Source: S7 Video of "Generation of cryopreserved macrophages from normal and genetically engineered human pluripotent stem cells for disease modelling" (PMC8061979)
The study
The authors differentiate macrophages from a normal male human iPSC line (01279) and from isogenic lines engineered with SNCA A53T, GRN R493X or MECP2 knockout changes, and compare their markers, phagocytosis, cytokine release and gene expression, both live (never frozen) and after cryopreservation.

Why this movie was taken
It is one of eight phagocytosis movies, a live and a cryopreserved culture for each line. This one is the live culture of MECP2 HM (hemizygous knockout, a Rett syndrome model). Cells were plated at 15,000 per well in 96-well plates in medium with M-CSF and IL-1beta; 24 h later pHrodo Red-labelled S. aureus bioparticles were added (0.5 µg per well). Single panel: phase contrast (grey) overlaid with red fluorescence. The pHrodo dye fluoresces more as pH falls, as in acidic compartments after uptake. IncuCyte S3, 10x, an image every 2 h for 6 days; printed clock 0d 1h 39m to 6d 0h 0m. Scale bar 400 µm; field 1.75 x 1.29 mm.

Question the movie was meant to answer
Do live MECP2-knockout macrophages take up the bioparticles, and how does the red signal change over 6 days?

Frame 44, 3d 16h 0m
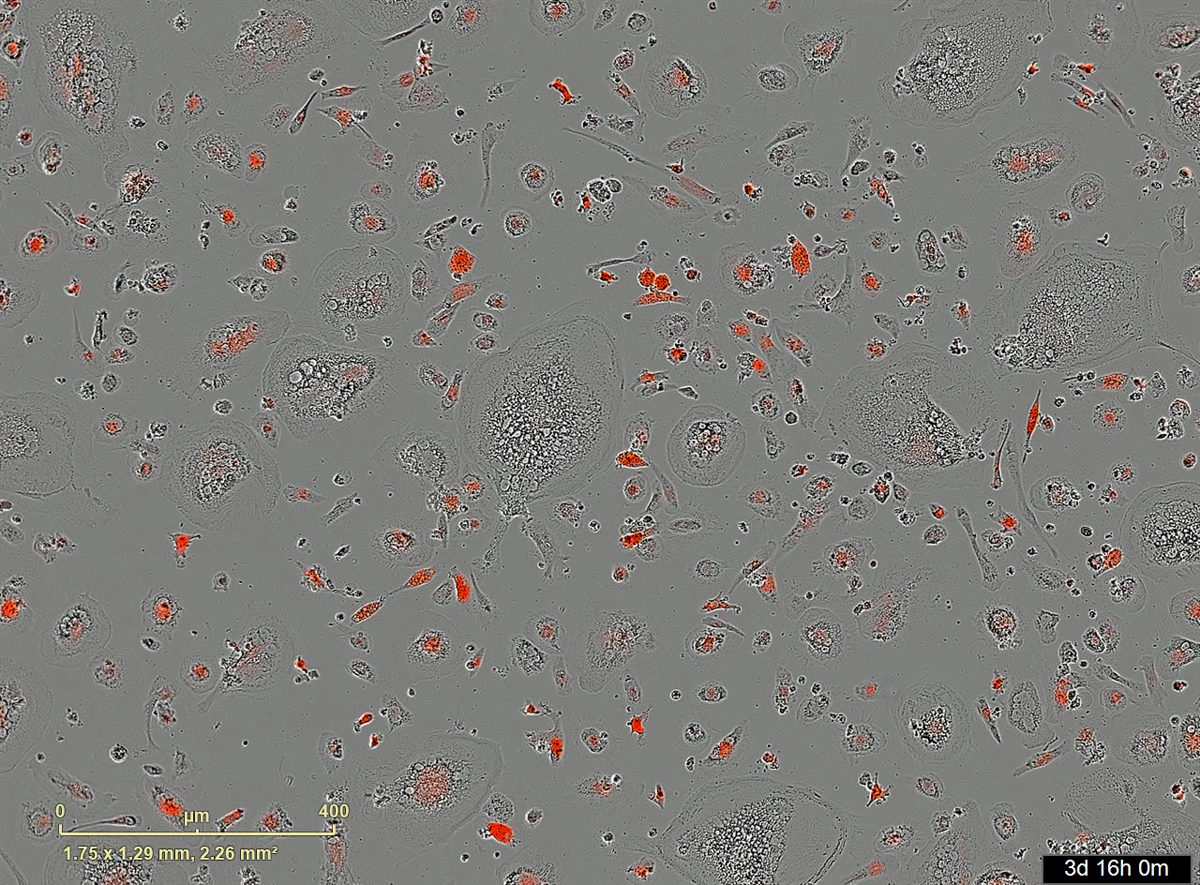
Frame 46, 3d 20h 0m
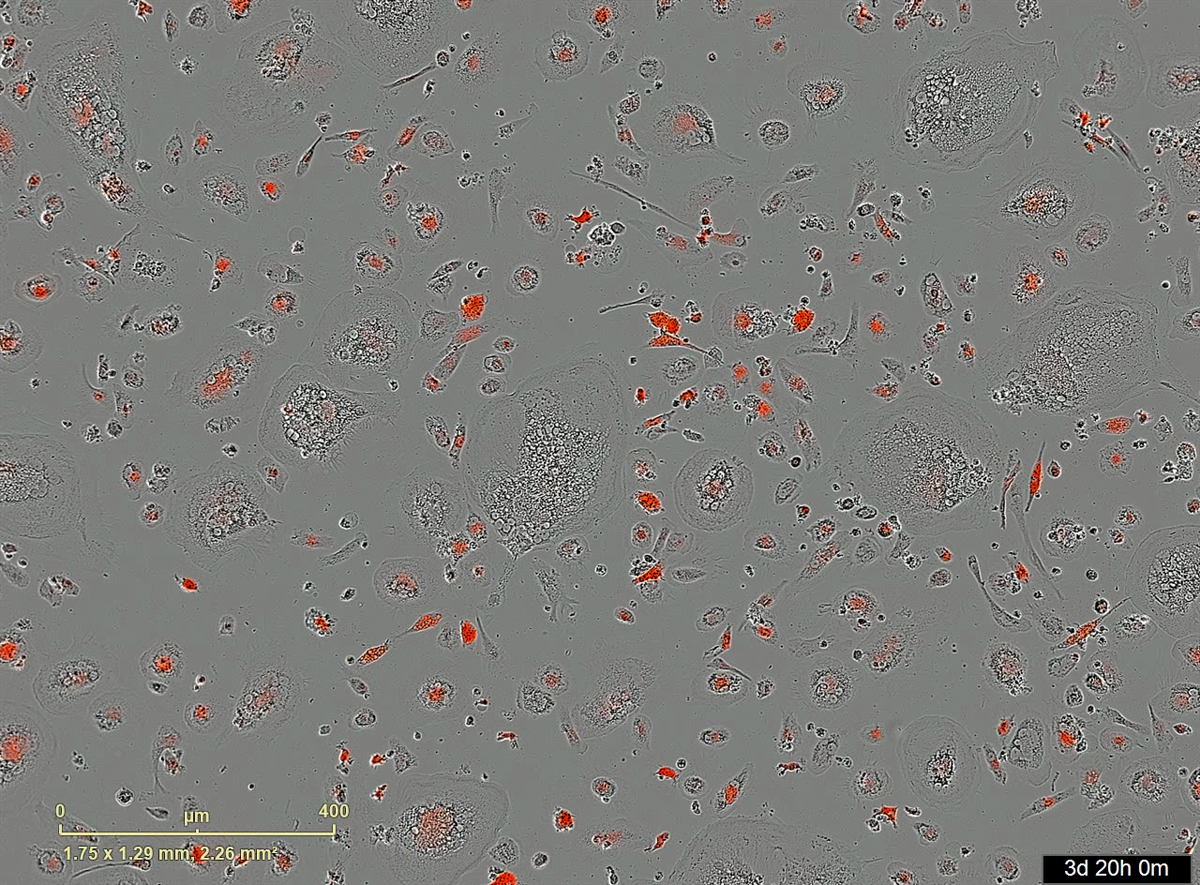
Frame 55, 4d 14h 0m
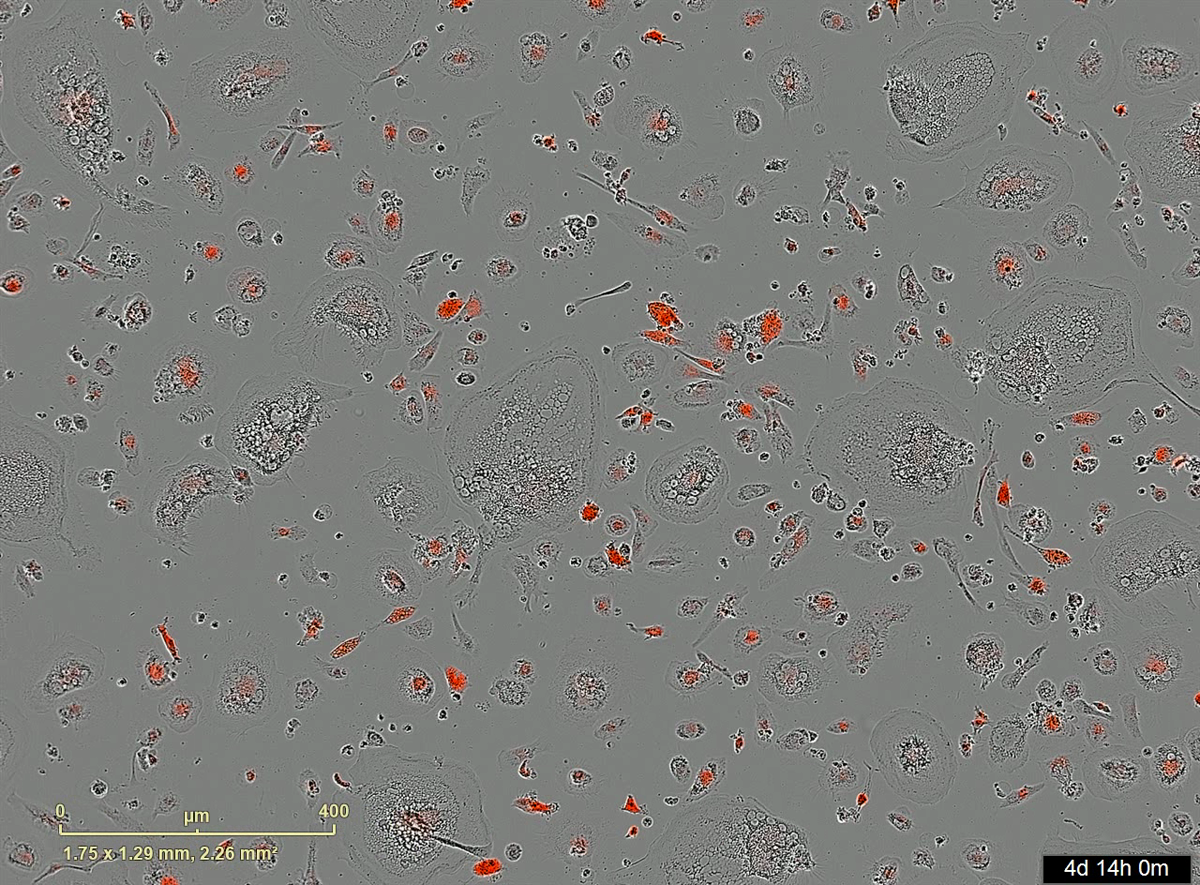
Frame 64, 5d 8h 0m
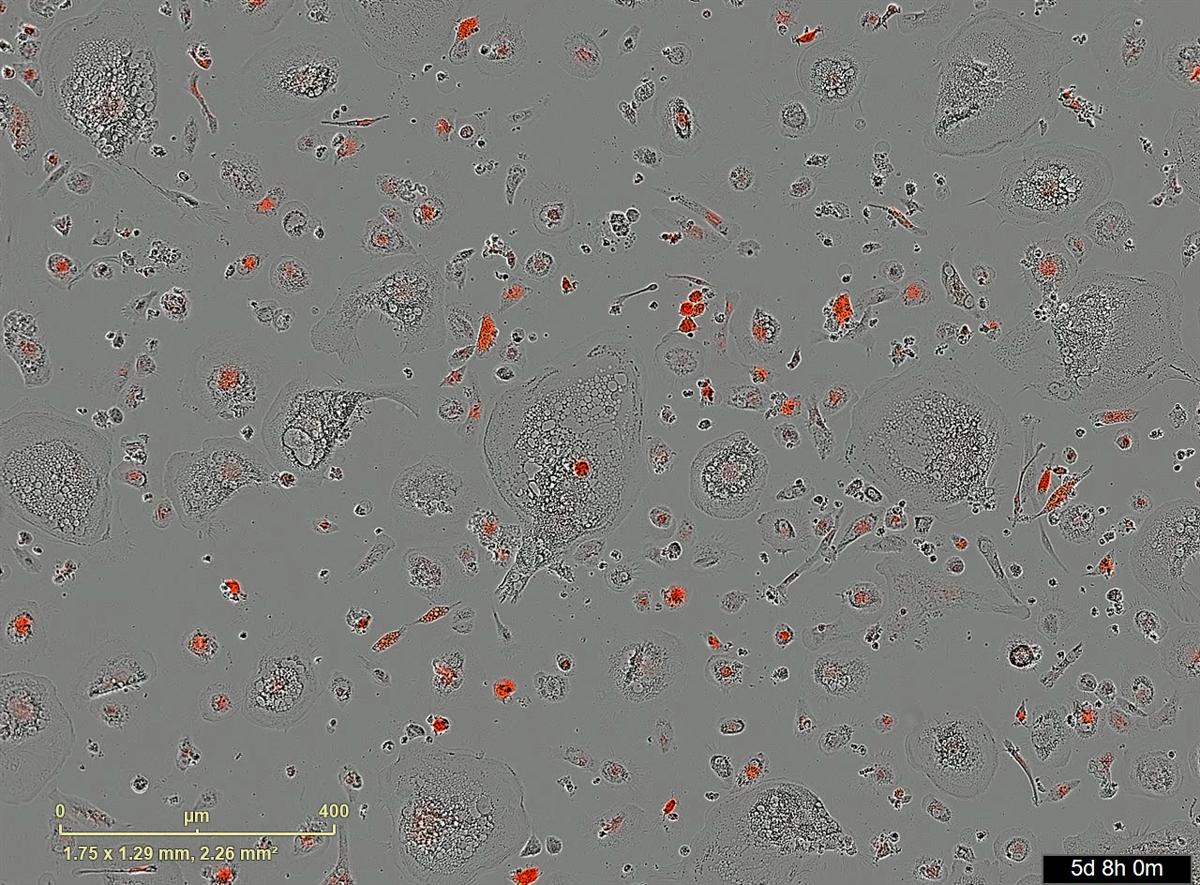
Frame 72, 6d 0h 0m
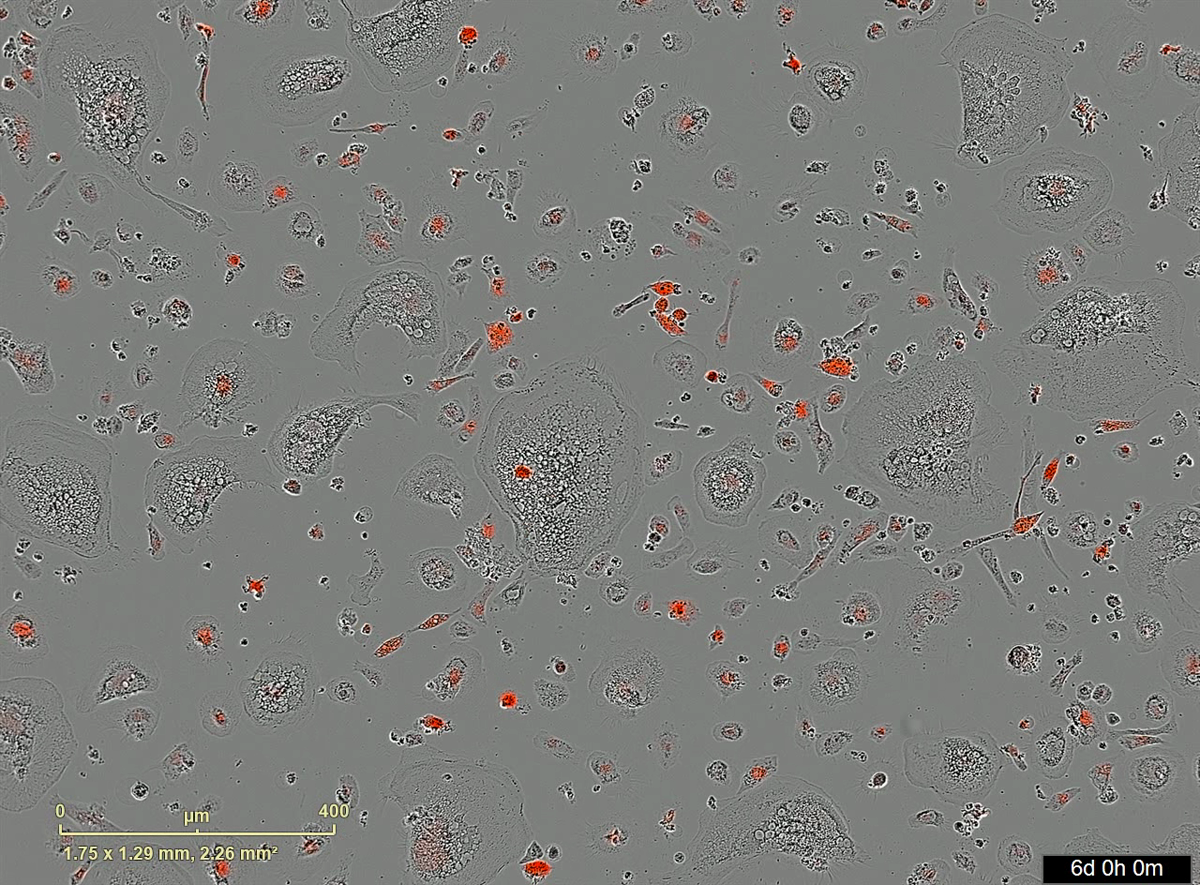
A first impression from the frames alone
A whole loaded cell appears to be taken into a giant cell and stays bright and compact until the end. Seen in frames: an irregular bright cell at the giant's edge becomes smooth and round by 4d 22h. It lies inside the giant's outline at 5d 6h and moves deep through the vesicle field, with similar size and brightness to 6d. Vesicles surround it, and it is repositioned along with them. Inference: this could be cell-in-cell engulfment, either of a dying macrophage or live entry, with slow or arrested digestion. A pHrodo-loaded prey would already be acidic, so the dye cannot report maturation of the new compartment. A cell riding above or below the giant remains possible. One event only.

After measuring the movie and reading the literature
Giant macrophage swallows or carries a loaded cell
In one event, a rounded-up macrophage full of red-labelled bacterial particles moves from the edge to the middle of a giant macrophage's outline and stays bright for the last 18 hours, but whether it was swallowed or merely carried on top cannot be told from this movie.

The decisive test, a z-stack or membrane label showing whether the body is enclosed, cannot be run on these files, and two substitutes failed to decide it: halo profile and vesicle co-motion. So the event is confirmed and its meaning is open.

What is seen is one event in one giant. In the live MECP2-knockout culture, a macrophage filled with acid-bright particles lies against the right flank of a very large, vesicle-packed macrophage. Between about day 3 and day 4.5 its red footprint shrinks from about 450 to 280 µm² and it looks smoother by frame 58, with dark granules attached, although its measured eccentricity was already low at frames 49-51. After jitter correction it hardly moves for 16 h, then shifts 48 µm inward between frames 62 and 63 and goes deeper in two more steps. It lies among the giant's vesicles in 10 of 10 frames from 63 to 72, 18 h; frame 73 nearly duplicates 72. Displayed red dips about 15% on entry and then recovers, with no progressive loss.

What is untested is death, capture and enclosure. In three of five sister movies opened, bright bodies lie on or in giants for many hours (S8, S2, S5). In one of those three, S8, a doublet that had accompanied a giant since frame 28 lies outside its margin by frames 69-72, still compact and red. A long stay within a giant's outline is therefore not proof of uptake. That counterexample is imperfect: the doublet mostly lay at the edge of the vesicle field or between two fields, one tracked member may have been swapped for the other, and expulsion is possible. In favour of engulfment, a bounded clear space adjoins the S7 body, but in one frame of ten (68); similar granules again sit beside it at 71. I put surface carriage at about 50% and engulfment at about 43%. Slow or arrested digestion is not supported by these data.

The opened figures of this experiment, Fig 5 and S4 Fig, plot whole-image red; the text searches and reviewer replies found no mention of the event. The nearest opened paper, PMC6571464, already shows bead-loaded macrophages dying and being eaten with cargo conserved; PMC4675895 shows giants ingesting large beads. What is left is a new setting. No link to MECP2 is claimed: carried bodies also occur in one 01279 and one GRN movie.

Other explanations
(1) Full engulfment, about 43%: for, central position, lucent space at frame 68, weaker halo after entry; against, that halo weakening does not separate from the S8 body's values. Slow or arrested digestion is a further step, untested: cargo was already acid-bright, the overlay is scaled and 18 h is short. (2) Live entry (entosis-like), below 5% and part of the 43%: the cell became still and smooth before entry, with no lamella seen later. (3) Beneath the giant, about 5%: not excluded by phase images. (4) Fusion, below 2%: the body stays compact and its red does not disperse. (5) Image artefact, below 1%: present in 10 of 10 non-duplicate frames with drift corrected.

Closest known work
Nearest: PMC6571464 (opened): time-lapse of a bead-loaded macrophage dying and being eaten by another macrophage, beads conserved and transferred. Same: loaded macrophage, macrophage eater, cargo kept. Differs: mouse bone-marrow cells, latex beads, not described as giant eaters in the passages read. PMC4675895 (opened): IL-4-induced mouse multinucleated giants ingest 20 and 45 µm beads, confirmed by confocal 3D; bound and internalised targets were told apart by antibody. PMC4669813, PMC4669715 (abstracts only): tethering of apoptotic cells as a distinct step. PMC11524473 (abstract only): microglia cannibalism in zebrafish. PMC13694713 (abstract only): apoptotic-cell load drives giant-cell formation. Left as new: only the setting, a human iPSC-derived giant with a S. aureus-particle-loaded cell, in one event with enclosure unproven.

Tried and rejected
Phase-halo profile as inside/outside test: 3-4 px band 138-163 at frames 50-62, 96-136 at 63-72; but S8 body on its giant spans about 101-156, so it does not discriminate. The fraction of bright perimeter did not fall on entry (0.79-1.0 before, 0.88-1.0 after). The S8 printout was cut off at frame 68, so the exit rests on images; frames 29 and 59 of that series were not viewed. Vesicle template matching failed. Automated count of red bodies in giants: mask called 25-55% of the field giant, so hits discarded; printout cut off at S8. Brightness decline as digestion readout: rejected, overlay is display-scaled; dip at 63-67 then recovery.

